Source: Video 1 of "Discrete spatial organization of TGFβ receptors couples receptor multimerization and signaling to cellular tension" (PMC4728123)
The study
The authors use high-resolution live imaging, single-particle tracking and biochemistry to ask how cellular tension affects the TGFβ receptors TβRI and TβRII at the cell surface, including near integrin-based focal adhesions.

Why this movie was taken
It follows TβRII in living ATDC5 cells (mouse chondroprogenitor line) treated with the ROCK inhibitor Y27632 (10 µM in the methods), used to lower actomyosin tension. Single greyscale panel; by the caption the signal is TβRII tagged with mEmerald, brighter where there is more tagged receptor in the imaged layer. The frames carry no channel label; a companion movie shows integrin α2-mCherry under the same treatment, so the channel rests on the caption and file order. Imaging is probably TIRF (a thin layer at the adherent surface), but the caption does not say. 91 frames cover 45 min (about 30 s apart if evenly spaced), played at 7 fps. No clock is printed and the frame of drug addition is not marked. Scale bar 25 µm.

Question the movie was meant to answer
Does the distribution of TβRII at the cell surface change over time with ROCK inhibition, and if so how, where and when?

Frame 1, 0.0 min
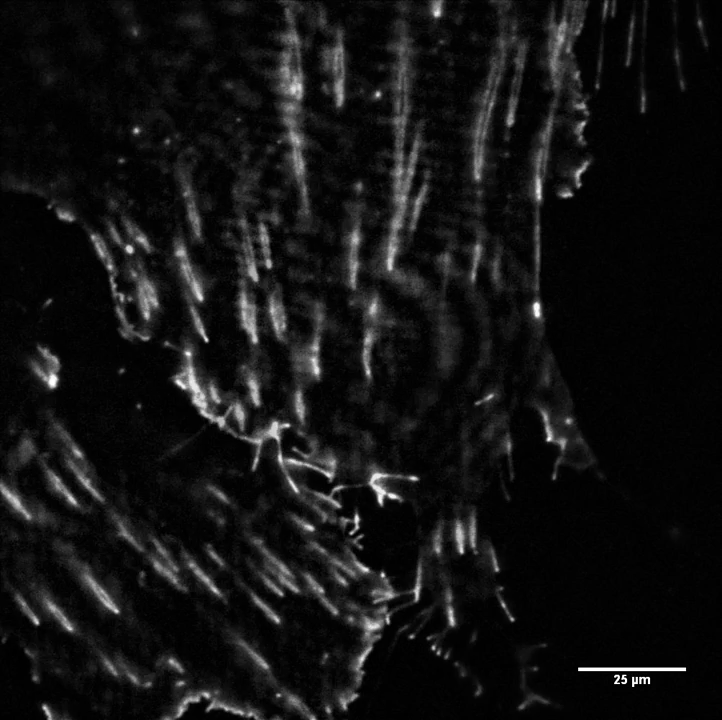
These ATDC5 chondroprogenitors hold TβRII, the receptor that binds TGFβ and then recruits and phosphorylates TβRI to start Smad signalling, in a plasma membrane pressed to the substrate at integrin adhesions. Normally ROCK keeps myosin II active by phosphorylating its light chain and inhibiting its phosphatase. Stress fibres then pull on focal adhesions, which in other cells shrink and dim under Y27632 (PMC12386929). The drug therefore tests whether receptor position depends on that pull.

The cells still look tensed and well anchored. TβRII-mEmerald (channel by caption) lies in parallel streaks, typically 5–20 µm long and up to about 30 µm, and a companion recording of these same cells shows integrin α2 in them, so they are adhesions. In about half of the upper cell's largest ones the receptor forms two rails, roughly 2 µm apart, with a dip where integrin α2 is densest: TβRII borders the adhesion core rather than filling it. The lower cell's thinner streaks show no such dip. The upper cell's free margin curves inward between anchored points, as expected of a contractile cell. Receptor is also bright along ruffled edges and in branched processes where the two cells meet.

If this is TIRF, membrane held closer to the glass would also look brighter. Drug timing is unmarked, so this may not be an untreated baseline.

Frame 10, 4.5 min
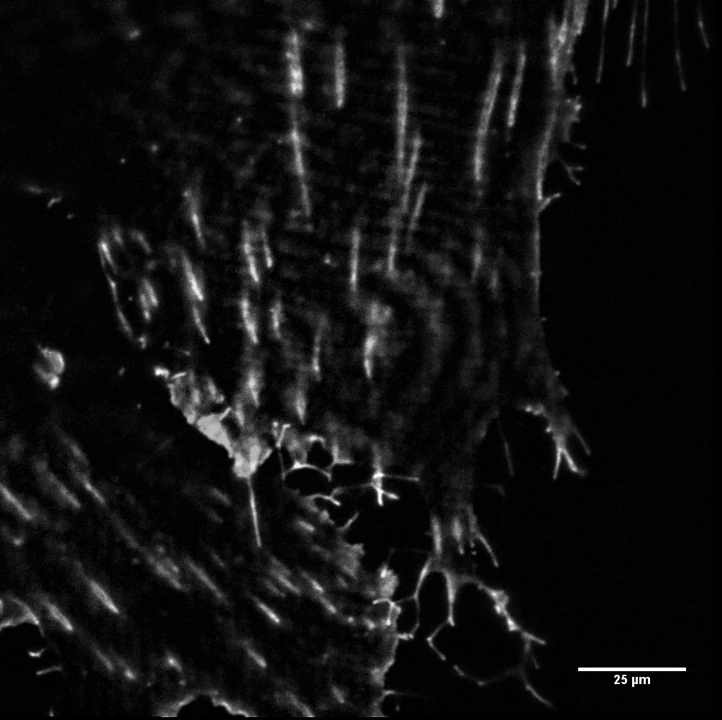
TβRII is moving into the adhesion cores, as expected if ROCK inhibition is already loosening the order that kept it at their borders. In the upper cell's largest streaks the two rails merge: no core dip is left by about 2.5 min, and the streaks narrow from roughly 2.8 to 2.0 µm by 4.5 min while signal at the core rises. They therefore look thinner without losing their place. In the companion recording integrin α2 at these cores starts to dim from about 3 min. Many lower-cell streaks have dimmed or become patchy, so receptor is being lost there.

The edges remodel at the same time, and at first the upper cell's free side gives way. Its upper lamella withdraws about 7–10 µm between 1 and 4.5 min, baring thin spikes, probably retraction fibres, and the flap lower on that side narrows to a fork. The lower tip opens from about 3 min into a net of thin TβRII-rich processes. Only where it meets its neighbour does the cell clearly protrude: a process about 15 µm long grows out between 2 and 4 min, and the ruffled edge spreads into a bright sheet by 4.5 min. In other fibroblasts Y27632 promotes protrusion with Rac1 activity at the edge (PMC4766498), so this may be its start. The sheet's brightness could also be folded membrane or closer contact with the glass.

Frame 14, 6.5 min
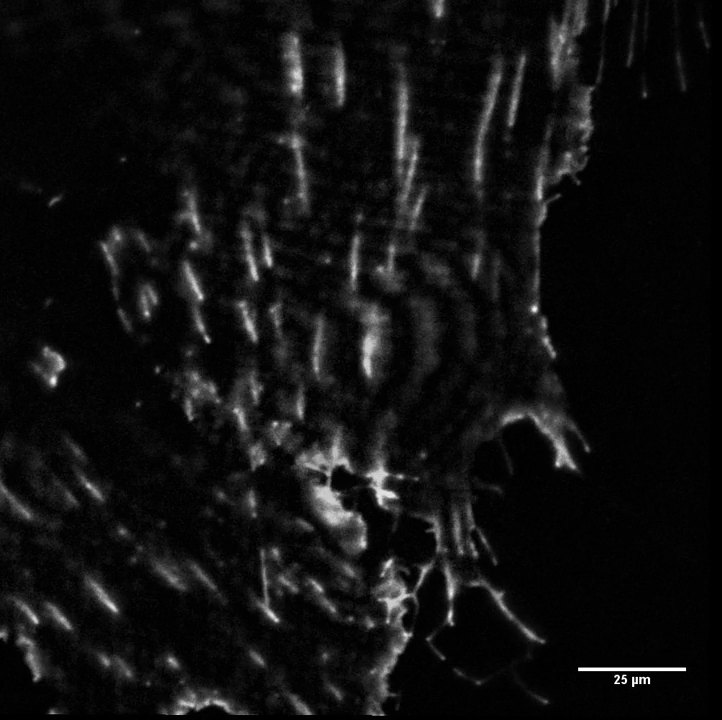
The cells are now making short-lived protrusions along several margins, consistent with edges freed from actomyosin restraint while Rac-driven actin assembly probably continues. Where they meet, the upper cell's TβRII-bright sheet breaks up and fades between about 5 and 6.5 min. Its long process keeps advancing at several µm per minute but loses signal in the middle from 6 min, so it has either broken or lifted away from the glass. Beside it, the lower cell's edge swells into a bright lobe that narrows the gap. The upper cell's free side refills its spiky, withdrawn stretch with a ruffled sheet roughly 20–25 µm long, so that loss was temporary.

Such rapid local loss favours membrane folding or changing contact over slow removal of receptor, though neither is proven. The upper cell's long streaks hold position as single lines, with TβRII still filling their cores, whereas integrin α2 there keeps dimming in the companion recording. Several lower-cell streaks are shorter or fainter. So receptor stays at the large adhesion sites even as they lose integrin, and is lost sooner from small ones.

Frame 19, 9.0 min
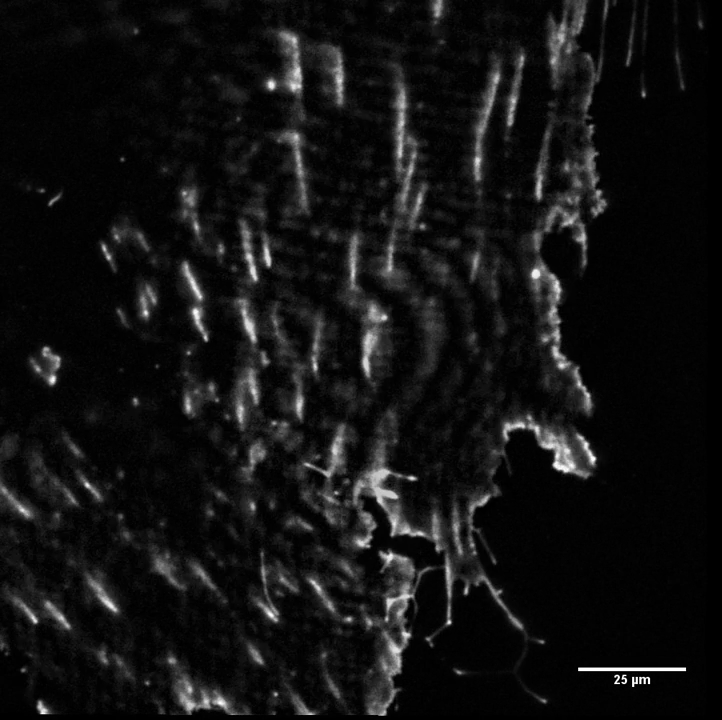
The upper cell is now spreading across its formerly concave free side, turning a tensed edge into lamella, probably because released cortical tension lets branched actin push the membrane outward. From about 8 min the margin beside the lower end of a long TβRII streak advances 11–12 µm, leaving that end well inside the cell. Further down, the spiky corner fills into a broad ruffled lobe. The cell also webs the space between its anchored points near the neighbour, around 7 to 7.5 min. In the companion recording the advancing rim carries a thin line of integrin α2, so the new edge is making contact as it moves.

The bright lobe in the contact zone dims from 7.5 min without its outline retreating, which fits folded membrane flattening or contact with the glass changing better than edge withdrawal.

Most long streaks keep their places and orientation while integrin α2 at their cores has fallen by roughly 30% since the start. TβRII thus remains at sites that are probably already weakening. New granularity at 8.5–9 min may be partly sharper focus, so it is not yet evidence of receptor clustering.

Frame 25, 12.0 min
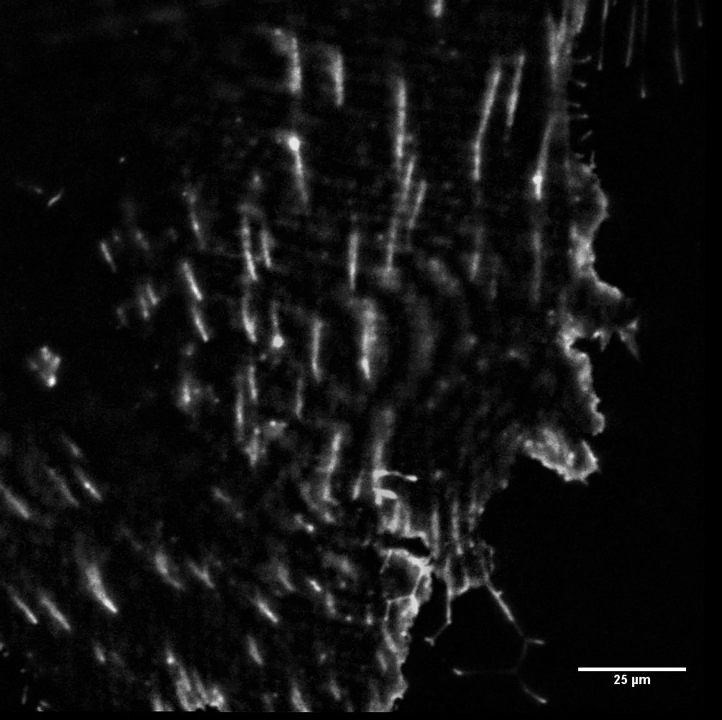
The upper cell redistributes its free edge instead of simply expanding. Between 9 and 10 min its lamella bridges the notch in this margin, and at 11.5–12 min a pointed ruffle pushes out some way below it, leaving the edge there up to about 15 µm further out. Higher up, the lamella gained earlier retreats several µm and leaves short spikes, so spreading is reversible; probably only protrusions that form adhesions last. The bay above the lower tip partly fills, and the two cells narrow the gap between them.

A faint TβRII streak now stands inside the freshly covered margin, in line with the older one. It is not a new site: it lies where the concave edge ran at the start, and the companion recording already shows weak integrin α2 there at 0 min. Membrane has advanced past it. At the long streaks integrin α2 has dropped by about 40% since the start, yet TβRII at their cores is no weaker, so this receptor pool is outlasting the adhesion protein beneath it.

A bright TβRII spot, probably a vesicle, travels roughly 20 µm from the margin along the edge streak. Another moves back and forth on an inner streak, suggesting cytoskeletal transport.

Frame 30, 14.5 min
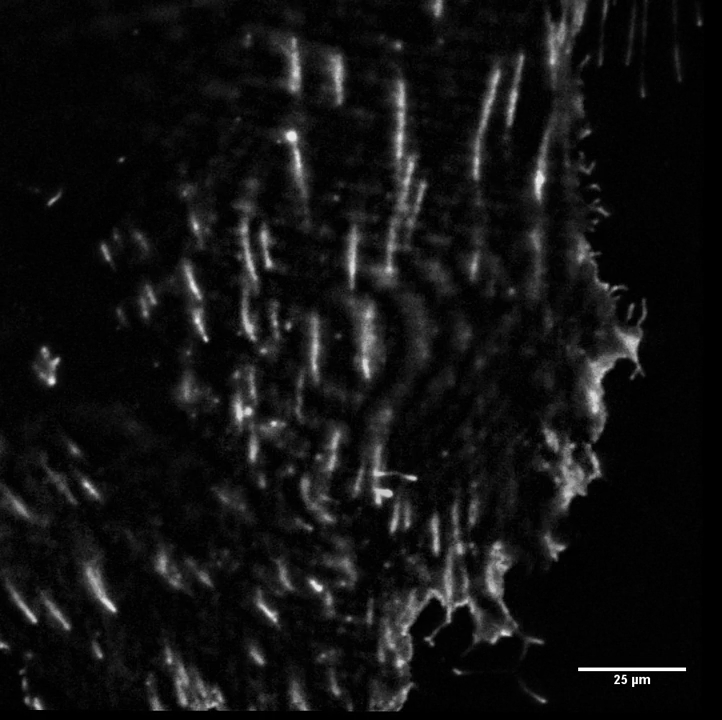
The upper cell is filling in its remaining concave margin, as expected if weaker actomyosin tension no longer holds arcs taut between anchored points while branched actin pushes outward. From about 13 min, dim lamella fills the bay between the ruffled lobe and the lower tip, probably advancing some 15–20 µm by 14.5 min. The tip also spreads a web along its thin outer process, which may serve as a pre-attached track. Higher up, the lamella retreats another 5 µm or so to short spikes, so gains remain reversible.

The gap between the cells closes by about 13 min, and its bright TβRII border breaks up by 14 min. The membranes now meet or overlap; junction formation cannot be judged.

As the tip spreads, short parallel TβRII streaks stand out behind its margin, suggesting that adhesion-like sites stay put while membrane moves past. Most long streaks also persist, whereas newly covered membrane is largely dim: spreading has not yet drawn this receptor pool away.

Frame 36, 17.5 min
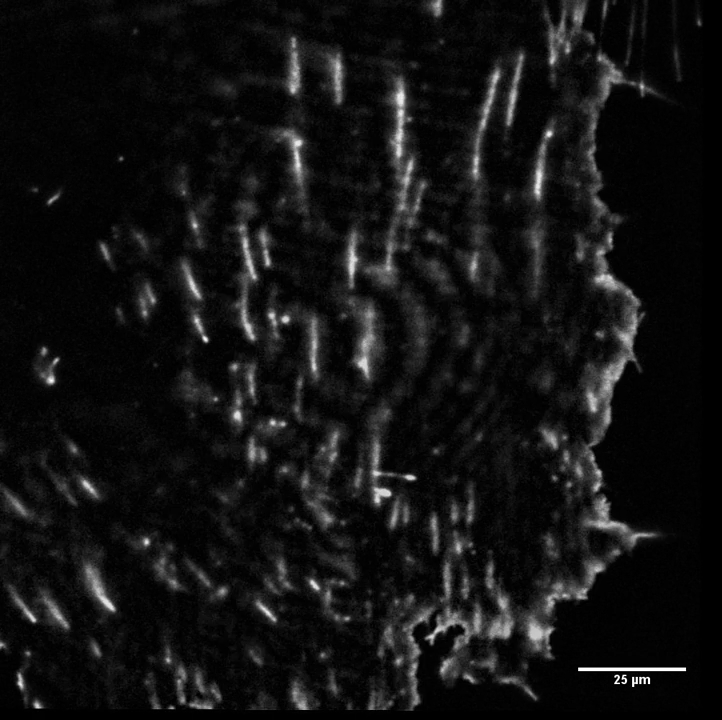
The upper cell's separate protrusions are merging into one broad, outward-bulging lamella, probably because weakly contractile cortex no longer pulls the margin inward while branched actin assembles along most of it. The bay between the ruffled lobe and lower tip is now clearly covered, and by 17.5 min the edge reaches up to about 15–20 µm further out there, bearing a new spike. The upper margin, which had retreated, also regrows: its spikes fill in from about 16 min, and by 17 min the edge is several µm further out. At the tip, lamella spreads over the web and narrows the opening beside the neighbour to a small cleft.

Long TβRII streaks barely move in either cell. The old edge streak now stands apart from the advancing margin, and a bright band at the tip thins to a streak as lamella spreads past it. This fits membrane advancing around retained adhesion-like sites, though contact with the glass may contribute. New lamella carries TβRII mainly at its rim and in patches, with no new long streaks yet.

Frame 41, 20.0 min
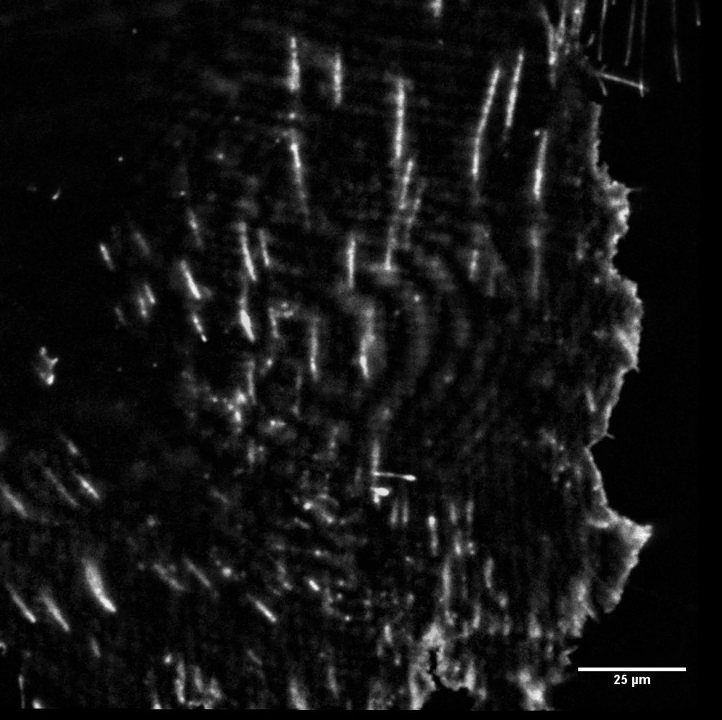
The upper cell keeps spreading from its lower half, but not everywhere: probably protrusion now wins where actin assembly outpaces the remaining pull, and loses where the edge is poorly held. The spike from 17.5 min acts like a leading rib: lamella fills in along its lower side, and by 20 min the edge there is about 8–10 µm further out. The tip's web spreads toward the neighbour, narrowing the cleft to a slit. By contrast, the top corner withdraws several µm at 19.5–20 min, baring thin spikes. Above the rib, the scalloped edge smooths into a concave arc, so some tension probably persists.

TβRII in the flattening side lobe dims to a thin rim, leaving a short streak behind the edge from about 18 min. In the companion recording the same place has had a compact integrin α2 patch since about 15–16 min, so this is a young adhesion with receptor at it, unmasked as the ruffle over it thins. New adhesions can evidently still form, but this one stays only a few µm long, which fits weak pull. The bright band at the tip shrinks to separate short streaks as lamella passes it. Long TβRII streaks stay in place in both cells.

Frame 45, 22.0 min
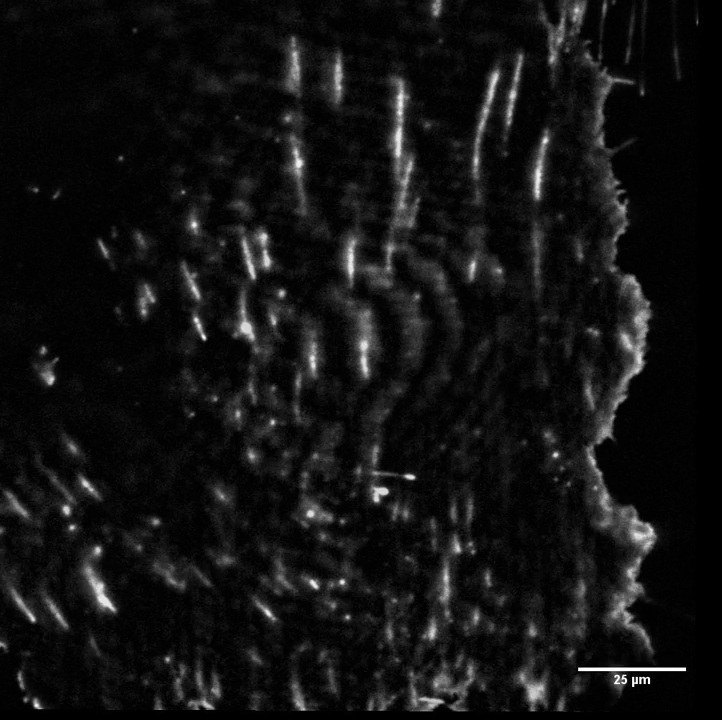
The upper cell keeps extending its lower margin by filling in beside the earlier rib, probably because branched actin advances more easily there than at the rib's own tip. The tip hardly moves, but the edge below it advances steadily, by 15–20 µm at its lowest visible part by 22 min. The slit beside the neighbour mostly closes after 20.5 min, and the top corner regrows a few µm, so its withdrawal was temporary. The arc above the rib stays concave, consistent with some remaining tension or firm anchorage.

Behind the advancing tip, several short TβRII streaks now fade or shorten in place, one almost disappearing. Integrin α2 fades at the same sites in the companion recording, so these small adhesions are turning over, not just lifting from the glass. Long streaks persist, as does the short one behind the side lobe, so size or maturity may affect retention. Bright TβRII spots become distinct behind the concave arc. Most of them coincide with integrin α2 spots, so they are probably small adhesions left as the ruffle there flattened, although vesicles carrying both proteins could look alike.

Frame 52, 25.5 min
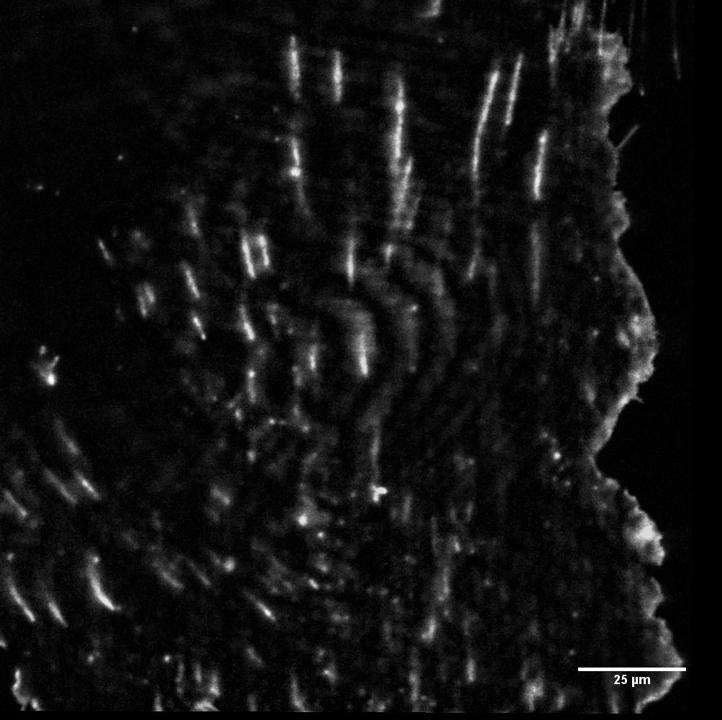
The upper cell still advances its edge locally while holding fixed points. This is probably branched actin filling weakly restrained stretches of margin between places where residual tension or anchorage persists. By 25.5 min, lamella at the top corner fills in among its spikes and reaches about 7 µm further out. The lowest visible margin gains a similar distance, and the side lobe broadens upward into a smoother convex arc. The notch between that lobe and the rib barely moves. The rib's own tip bunches into a compact, TβRII-bright ruffle, probably folded membrane, and a new cleft opens just below it at about 25 min.

Behind these edges, smaller TβRII streaks keep weakening, and near the tip most of the integrin α2 in the companion recording has gone too, so those adhesions are disassembling. The short streak behind the side lobe behaves differently: its TβRII drops by about 40% from its level near 19.5 min and blurs, while integrin α2 there is still at full strength. Receptor can therefore thin out before the adhesion itself comes apart, though membrane lifting from the glass may add to the dimming. The long upper streaks barely change, so TβRII stays with the largest sites.

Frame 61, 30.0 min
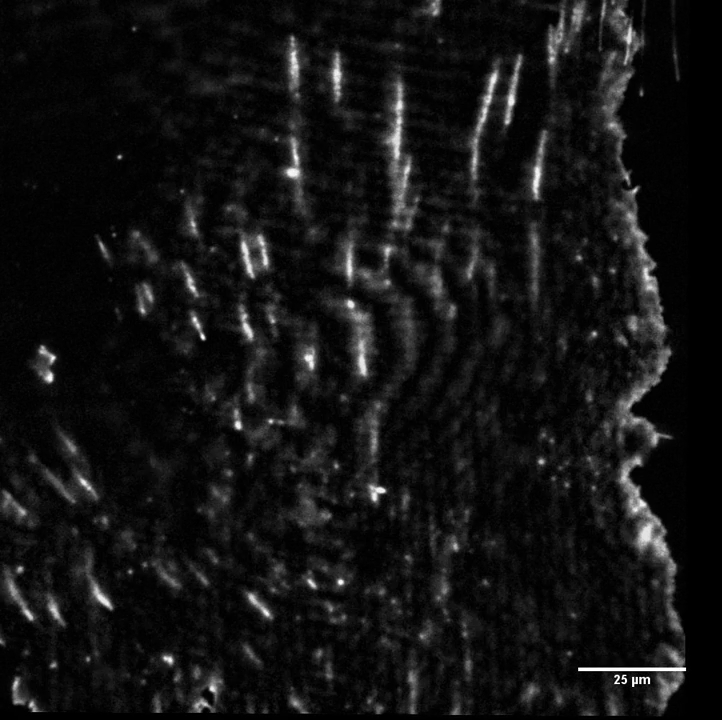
The upper cell is now advancing the stretches of margin that had stayed concave, so whatever held them, residual tension or anchorage, was only temporary. The notch above the rib begins moving by about 27 min and lies roughly 7 µm further out by 30 min. A fine spike appears there at 28 min, and a small TβRII-rimmed lobe with its own spike fills the area between 29 and 30 min, probably branched actin expanding beside a filopodium. The arc above the side lobe advances about 5 µm and becomes jagged, while the cleft below the rib closes by 28 min.

Most TβRII-bright spots behind the notch stay where they were as the edge moves away, each over an integrin α2 spot in the companion recording, so they are probably small adhesions left behind. The brightest shifts about 4 µm inward, more like a vesicle or a sliding adhesion. Behind the side lobe, the short adhesion now loses most of its integrin α2 between about 26 and 30 min, with only a faint TβRII patch over it. Streaks near the lower tip fade further, but the long upper ones persist, with no comparable streaks in the new lamella. The wavy bands between them are probably optical interference, so I would not read them as receptor reorganisation.

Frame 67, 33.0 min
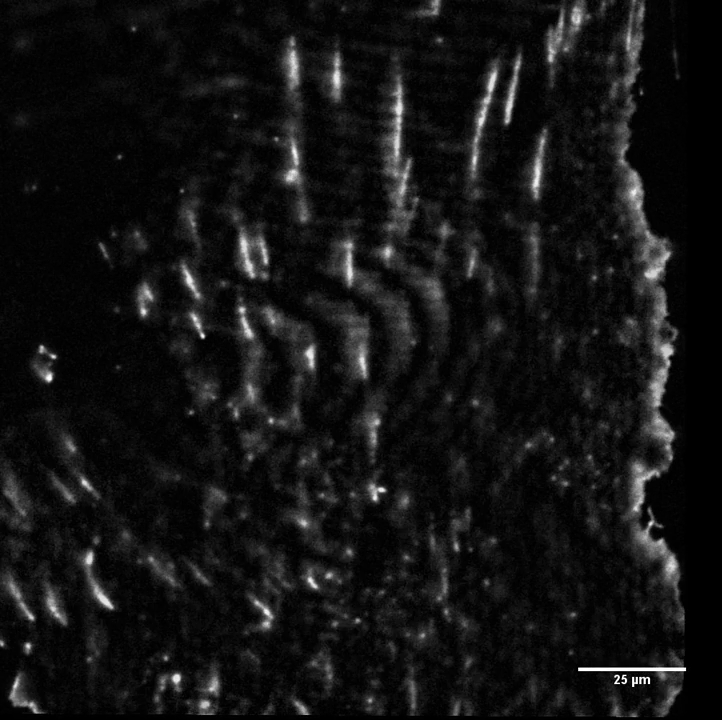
The upper cell is turning its last deep concavity into nearly continuous leading lamella, probably because neighbouring patches of branched actin now merge with little contractile restraint. The notch above the small spiked lobe fills progressively from 30.5 min and sits about 8 µm further out by 33 min, while the lobe loses its spike and merges with the margin. At the top corner, lamella advances a few µm among the spikes, and a TβRII-bright ruffle bulges from the side lobe from 32 min. Just below the spiked lobe, the edge instead withdraws several µm, leaving a branched thread at 32.5–33 min, probably a retraction fibre held by a surviving attachment.

TβRII still marks the rim, and the new lamella contains no long streaks. The brightest spot behind the old notch drifts about 4 µm further inward and fades. An integrin α2 spot moves with it in the companion recording, which favours a vesicle carrying both proteins, or a sliding adhesion remnant; its stationary neighbours sit on small integrin α2 spots. The long upper streaks keep their places, still with TβRII along the cores of adhesions that have lost much of their integrin α2.

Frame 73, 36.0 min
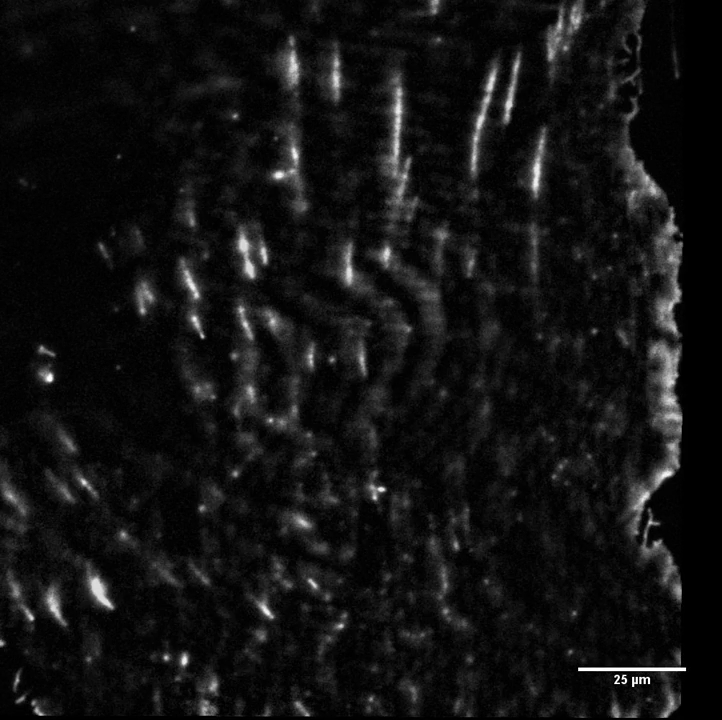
The upper cell is consolidating its separate side lobes into one broad leading front, probably as branched actin fills between fine spikes. Spikes bristle from the side lobe at 33.5-34 min, lamella spreads around them by 35 min, and the margin gains about 4-7 µm. TβRII now forms a wide rim band several µm deep, perhaps from ruffled or closely apposed membrane. The front has nearly reached the field limit, so its later straightness and apparent stop may be cropping.

Poorly held edge is lost at the same time. The top corner opens into gaps crossed by branched threads at 35.5-36 min, probably retraction fibres, and the lower notch also deepens slightly around its thread.

Mid-sized streaks in the upper cell dim or shorten, whereas one in the lower cell loses its bright upper head from about 34 min and becomes a thicker, brighter patch, suggesting local remodelling of receptor around an adhesion-like site. The long upper streaks still persist in place.

